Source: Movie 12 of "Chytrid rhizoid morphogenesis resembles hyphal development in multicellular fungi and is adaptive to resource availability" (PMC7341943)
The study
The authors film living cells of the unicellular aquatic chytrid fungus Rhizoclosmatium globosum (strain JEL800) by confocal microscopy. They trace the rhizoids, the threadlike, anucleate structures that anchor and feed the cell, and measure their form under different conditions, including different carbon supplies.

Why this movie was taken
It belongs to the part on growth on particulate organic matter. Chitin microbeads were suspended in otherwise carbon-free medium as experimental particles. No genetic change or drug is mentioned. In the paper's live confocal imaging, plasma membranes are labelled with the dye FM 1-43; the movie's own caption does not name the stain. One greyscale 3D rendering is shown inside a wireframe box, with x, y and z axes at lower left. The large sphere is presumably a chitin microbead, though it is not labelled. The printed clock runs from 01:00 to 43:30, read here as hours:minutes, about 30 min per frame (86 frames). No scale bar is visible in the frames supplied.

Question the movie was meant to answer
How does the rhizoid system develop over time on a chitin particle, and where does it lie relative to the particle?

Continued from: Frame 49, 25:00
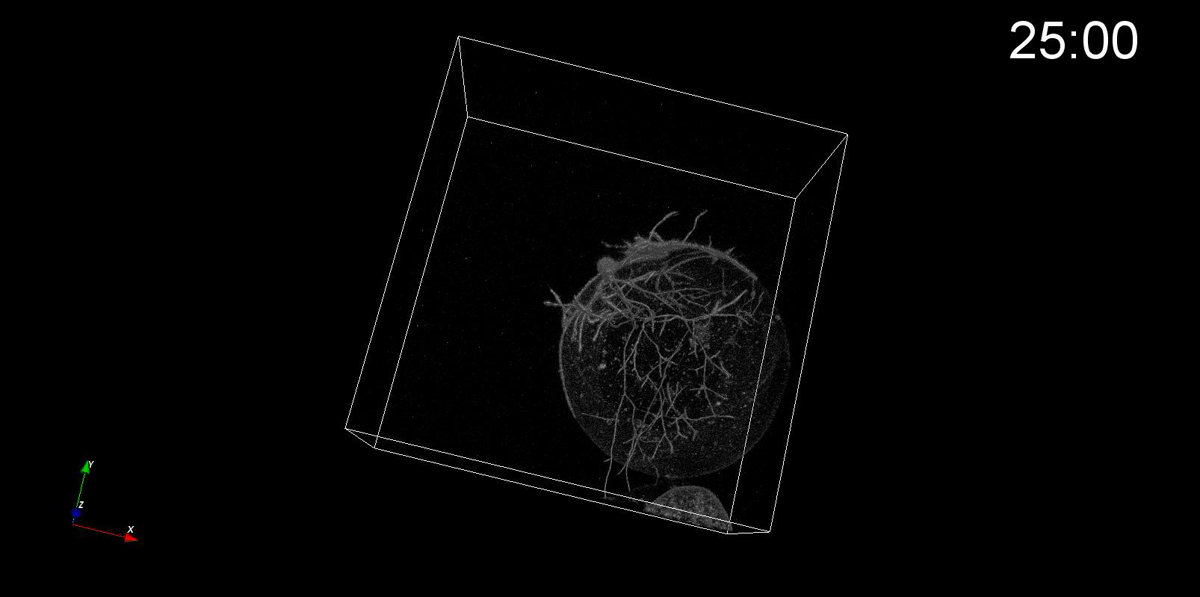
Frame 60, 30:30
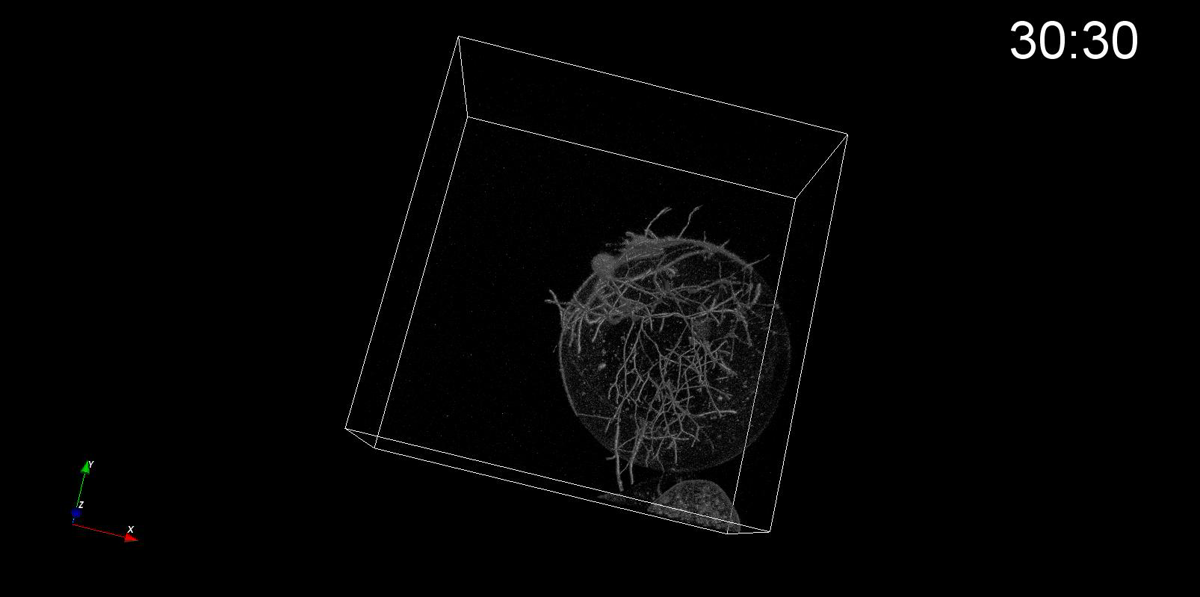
The cell is now enlarging its body while still packing rhizoids into ground it already holds. The body, which had widened slowly through the first day, is roughly a quarter wider than at 25:00, or about double in volume. Chitin-derived sugar is probably supporting both cell-body and rhizoid growth, although nuclei and sugar flow are not visible here. A companion cell with a sparse, carbon-starved type of network keeps a small body of almost constant width over the same hours, which strengthens the case that this one is feeding.

In the far half of the bead, side branches keep lengthening and forking until they crisscross as a dense mesh, with steady infilling rather than a burst. The network also thickens near the cell. Many crossings could still be overlap at different depths, so fusion cannot be claimed.

Two rhizoids passing the far rim become stouter, one by 27:30 and the other by 28:30. Each change takes a single half hour along much of the visible thread, so a swaying thread settling into sharper view is at least as likely as maturation into a trunk. A fine rhizoid grows across the gap to the neighbouring particle and reaches its edge, in projection, by about 29:00; real contact is unproven. A new thread enters the water from the rim well beyond the tuft by 27:30 and persists, so the loss of free rhizoids is not a general withdrawal. The bead's outline remains intact, so any digestion has not visibly eroded it.

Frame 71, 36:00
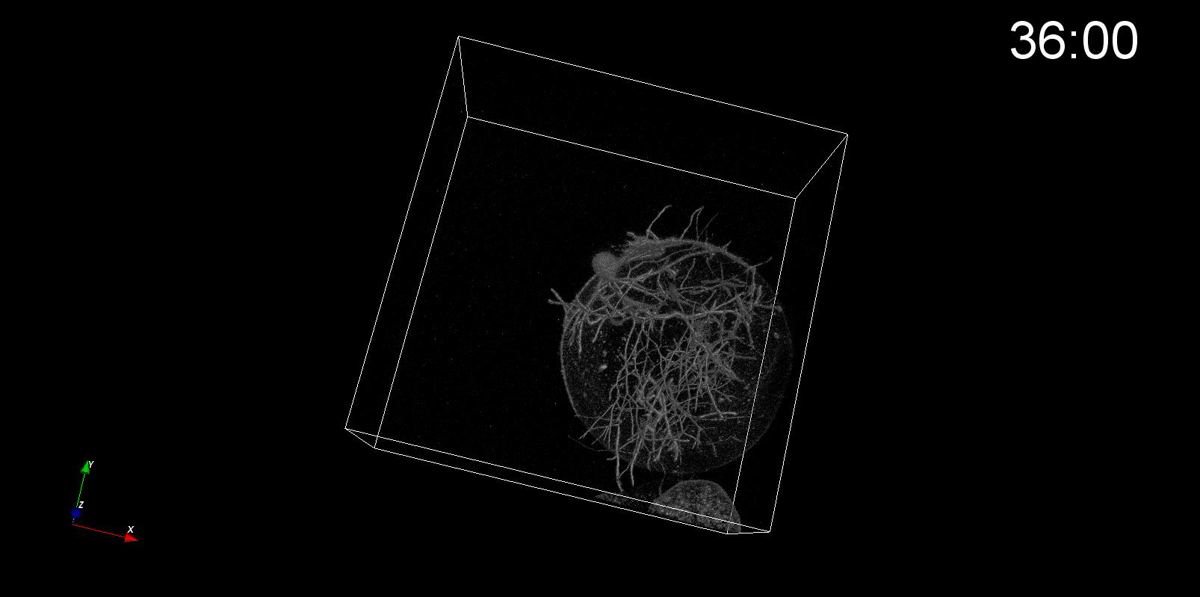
The cell is putting most of its growth into the chitin-associated mesh in the bead's far half, which is filling faster than the zone near the cell and now nearly matches it in coverage. Infilling is gradual to about 33:00, then fine forks multiply until individual branches are hard to follow. Late branches also fan toward the previously sparse rim, with a thin thread passing it by 35:00 and changing angle by 36:00. The two stout rhizoids beyond the far rim barely lengthen, so new tips are favoured on chitin over extending these older outward threads, probably because sugars are released there. The fine rhizoid that spans the gap to the neighbouring particle persists without branching there. Much of the bead's flanks stays sparse, so exploitation is patchy.

A trunk crossing the bead and a branch off it look stouter, fitting heavier transport. The body stays about the same width as at 30:30, so its swelling has paused while the network grows.

The two older free rhizoids near the cell now hold their angles, so either they have stiffened or the water is calmer. Beside them, two new thin threads leave the rim from about 35:00, one upright and one slanting and very faint; they need to persist.

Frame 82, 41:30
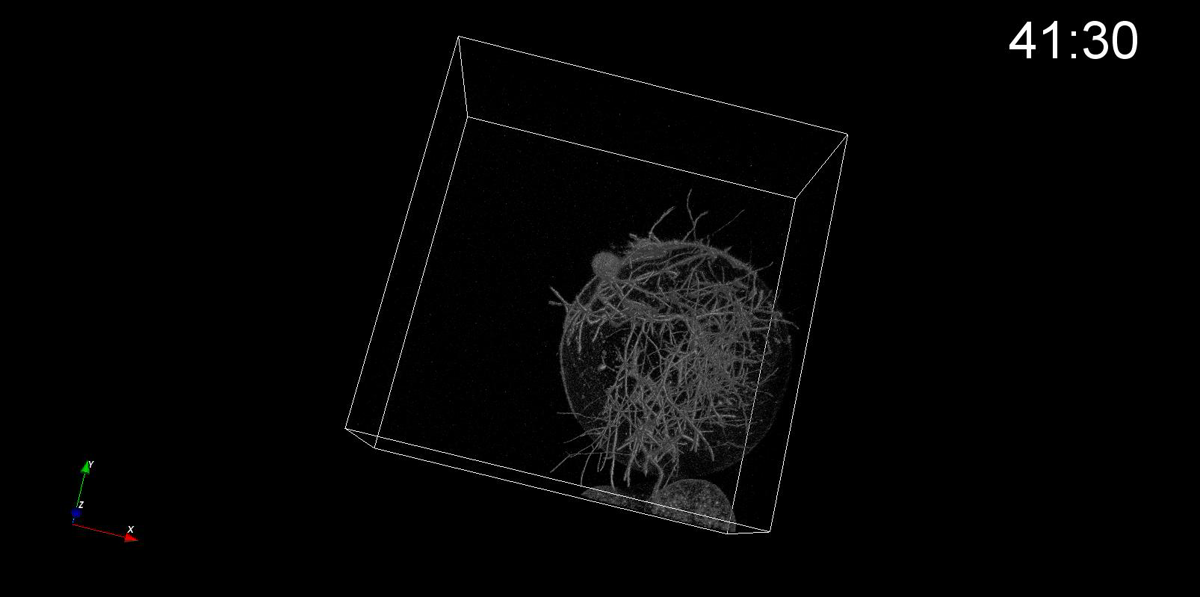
The cell is saturating its feeding ground and its network is now spilling past it. Forks fill the gaps between trunks in the bead's far half steadily, until by 41:30 most single branches are lost in the mesh. The growing margin keeps moving outward: fine tips fan past the rim on the far side, and others clearly cross the flank opposite the cell by 39:00. These tips may simply overshoot where the chitin curves away, or crowding and local depletion may favour leaving. One flank near the cell stays sparse, so exploitation remains uneven.

The rhizoid that has long spanned the gap to the neighbouring particle suddenly looks stout and kinked at 41:00, still ending at that particle's edge as the particle shifts slightly. So abrupt a change is more likely a thread moved into clearer view, or joined by another, than gradual thickening. Contact or colonisation is unproven.

The two thin free threads that emerged near 35:00 persist and lengthen. The upright one swings across an older neighbour by 39:30, while the two older rhizoids still hold their angles. Young threads bending while old ones stand firm in the same water favours stiffening with age over calmer water. The cell body swells by about a tenth in width, with no visible zoospore release. The bead keeps its outline, and depth remains unresolved.

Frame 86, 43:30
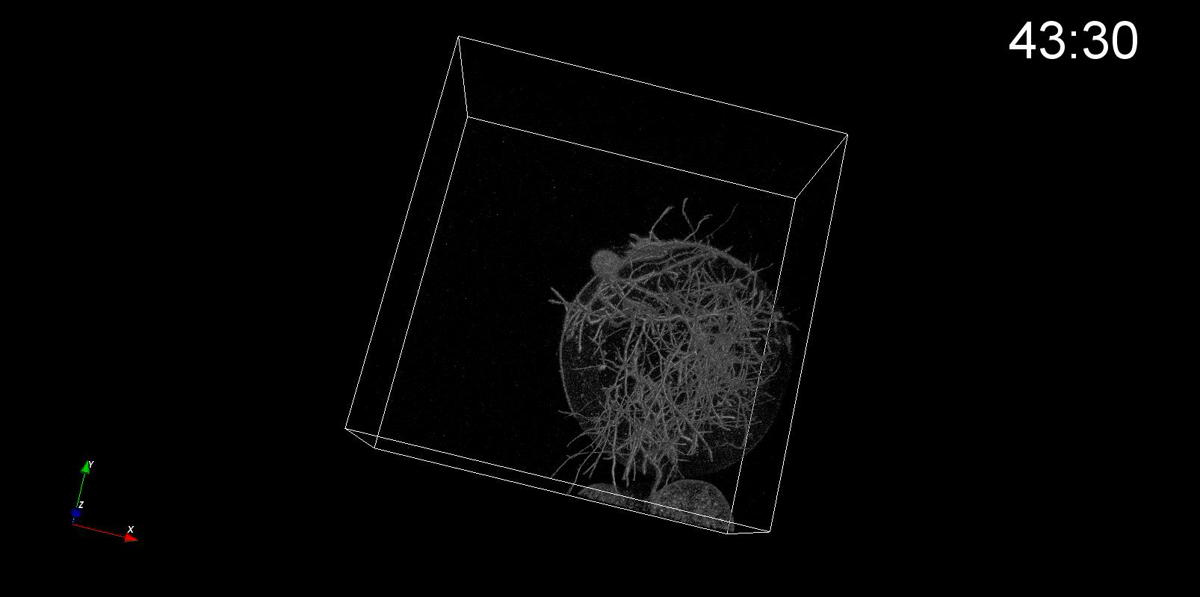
The cell is still adding feeding surface as the movie ends, and it has begun to probe the flank it had left nearly empty. Beside the small bright speck there, fine threads become clearer from 42:30, and by 43:30 one runs outward toward the bead's rim. The speck itself is part of the bead, since it was already there before any rhizoid had grown and has moved with the particle; the new threads are simply reaching it. Elsewhere short forks keep thickening the mesh, a modest gain over two hours, and tips beyond the far rim lengthen slightly toward the edge of the imaged volume.

The free rhizoids near the cell bend and curl at their tips rather than clearly extending. A stout rhizoid still seems to meet the neighbouring particle, but no branching network appears on it, so colonisation remains unproven.

The cell body barely changes and releases no visible zoospores, so the cell is probably still feeding rather than reproducing. The bead keeps its outline; any digestion is local or internal, and this view cannot establish how deeply the rhizoids penetrate.

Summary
A single *Rhizoclosmatium globosum* cell turns a chitin bead into its foothold and probably its food. Rhizoids anchor it and likely carry secreted chitinases to the chitin and absorb the released sugars; this species' secretome is rich in chitinases (PMC12115818). At 01:00 only a small settled body marks the bead. An inward thread appears by 02:00–02:30, and by 06:30 the cell has branched rhizoids against the bead and one reaching into open water. Through 17:00 the network grows both ways, the chitin-associated trunks reaching past mid-bead, and when the bead shifts the network moves with it. Long rhizoids approach the far rim by 19:00. From 22:00 branching fills the bead's far half, becoming a mesh by 30:30 and nearly hiding individual rhizoids by 43:30. The body widens slowly at first, faster between 25:00 and 30:30, and doubles in width between 06:30 and the end, with no zoospore release. Digestion is never visible, and early growth proves little because cells without carbon also extend rhizoids. The later dense branching with a swelling body is stronger evidence: a companion cell with a sparse, carbon-starved type of network keeps a small body throughout.

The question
The movie answers it partly. Development is clear: germination on the bead (02:30), a few branches (06:30), long trunks plus free rhizoids (17:00), then repeated branching into a dense, uneven mesh (30:30, 43:30). Most rhizoids come to lie against or within the chitin, while a minority extend into water near the cell and beyond the far rim, one spanning the gap to a neighbouring particle. Some follow the bead's edge (17:00), which supports surface growth. Rhizoids crossing the disc could be on the surface or inside, because this fixed projection does not resolve depth. Elsewhere, rhizoids of this strain are reported both to groove the surface of chitin microbeads and to penetrate them (PMC7532721), and companion reconstructions at 24 h show many more rhizoids once the bead is made translucent. The mesh here is therefore probably partly internal, but this view alone does not show it.

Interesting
First, the network reaches across the bead before filling it, with bushy branching from about 22:00 far from the cell while one flank stays sparse. Local sugar may promote branching: cells reconstructed with ample carbon at 24 h are far bushier than those without. I am confident of the pattern, not the cause; compare tip number and branching on chitin with that on inert beads of the same size.

Second, free rhizoids seem to be recaptured by the bead: one settles along its edge by 11:00, another disappears from the water by 22:30 as a rim line appears, and much of a tuft sinks toward the rim by 24:00. Adhesion could convert searching rhizoids into feeding ones. Confidence is good for the first case and moderate for the later two, where breakage is possible; use faster imaging and non-adhesive beads.

Third, body enlargement lags behind rhizoid growth without being absent. The body is about a quarter wider at 16:30 than at 06:30 and about 40% wider by 25:00. It gains another quarter by 30:30, pauses to 36:00, then widens a little more. The cell may build absorptive surface before its sporangium. I am confident of the lag, less so of the allocation; measure both volumes and nuclear number on chitin, with and without added soluble sugar.

